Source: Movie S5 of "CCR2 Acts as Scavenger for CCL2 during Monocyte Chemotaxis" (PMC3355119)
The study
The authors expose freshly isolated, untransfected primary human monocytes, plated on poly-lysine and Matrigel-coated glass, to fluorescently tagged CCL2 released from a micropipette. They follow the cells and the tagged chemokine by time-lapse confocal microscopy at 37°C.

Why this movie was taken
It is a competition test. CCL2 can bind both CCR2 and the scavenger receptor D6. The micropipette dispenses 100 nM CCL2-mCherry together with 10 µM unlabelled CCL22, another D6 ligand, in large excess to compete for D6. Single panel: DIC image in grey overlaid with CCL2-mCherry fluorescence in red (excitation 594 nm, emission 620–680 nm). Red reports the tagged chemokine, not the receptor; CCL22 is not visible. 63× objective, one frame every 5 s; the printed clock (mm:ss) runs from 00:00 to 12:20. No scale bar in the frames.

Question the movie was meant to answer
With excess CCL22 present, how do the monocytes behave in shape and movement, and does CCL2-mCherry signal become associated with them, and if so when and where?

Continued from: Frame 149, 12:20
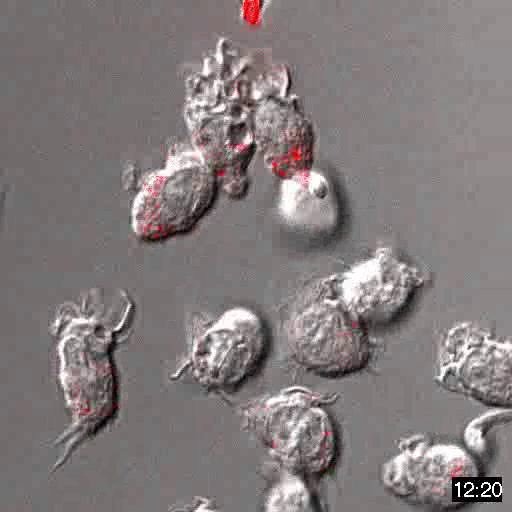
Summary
Human monocytes read a CCL2 gradient through surface receptors, probably mainly CCR2. In leukocytes, such Gi-coupled receptors drive actin assembly at the front and myosin contraction at the rear, and bound chemokine can be internalised. At 00:00 the cells were mostly round, with no detectable CCL2-mCherry. After the pipette arrived by 00:30, they ruffled by 00:45 and carried chemokine from about 00:55, mostly facing the source. Between about 02:05 and 02:30 one cell's signal passed from its front side to its rear, then grew several-fold there by 02:55. Several cells crawled sourceward by 03:10. They re-aimed when the pipette was withdrawn (03:20–04:55), converged from 06:30 and formed a polarised arc by 07:40. By 10:00 cells were approaching from opposite sides. Through 12:20 the leading cells alternated ruffled extensions with rear shortening, while chemokine grains stayed mostly in their back halves. Rearward cortical flow, endosome transport or both could explain this. Responses were uneven: some cells stalled, probably lifted off, or, like one former leader at 10:55, balled up.

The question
With excess CCL22 present, monocytes still ruffle, polarise and follow the moving source, and many become associated with CCL2-mCherry. Signal appears from about 00:55, first mostly on the pipette-facing side, then as grains mainly in the rear (04:55, 08:05, 10:40, 12:20). The movie answers the descriptive question clearly, although one optical plane only suggests internalisation. Companion recordings help with the receptor question. With CCL2-mCherry alone (Movie S1), monocytes also ruffle within seconds, polarise and gather rear grains, so CCL22 neither abolishes this pattern nor is needed to produce it. With a CCR2 antagonist (Movie S6), three cells stay round with no visible uptake for 12 min. Together these favour CCR2. They do not show how fully D6 was blocked, and pipette distance differs too much between movies to say whether CCL22 lowered uptake. CCR4 could still contribute to movement here.

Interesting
1. Chemokine load does not predict motility. The ligand-rich cell lagged at 08:05 and stalled by 09:30, while cells with less signal advanced; the middle cell loaded its rear at 08:00, led the row, then balled up by 10:55. Receptor desensitisation or weak adhesion could explain this. The observation is fairly secure, the cause a guess; track speed against signal per cell, with CCR2 surface staining.

2. Several cells became visibly ligand-positive only as they polarised (07:15–08:05). Polarity is probably not needed for uptake: pertussis toxin-treated monocytes (Movie S8) collect grains while staying unpolarised, with the grains scattered or clustered but without a trailing rear. Flow may therefore mainly concentrate sparse ligand. Timing is moderately secure, though focus could contribute; measure whole-cell fluorescence in z-stacks, with and without myosin or endocytosis inhibitors.

3. CCL2-mCherry crowded around a large dark compartment in one cell (10:00–10:40) rather than filling it. Endosomes may cluster beside a macropinosome or vacuole, separating receptor-mediated uptake from bulk fluid uptake. This is one cell in one plane, so confidence is low; combine fluorescent dextran, endosome markers and CCR2 labelling in three dimensions.

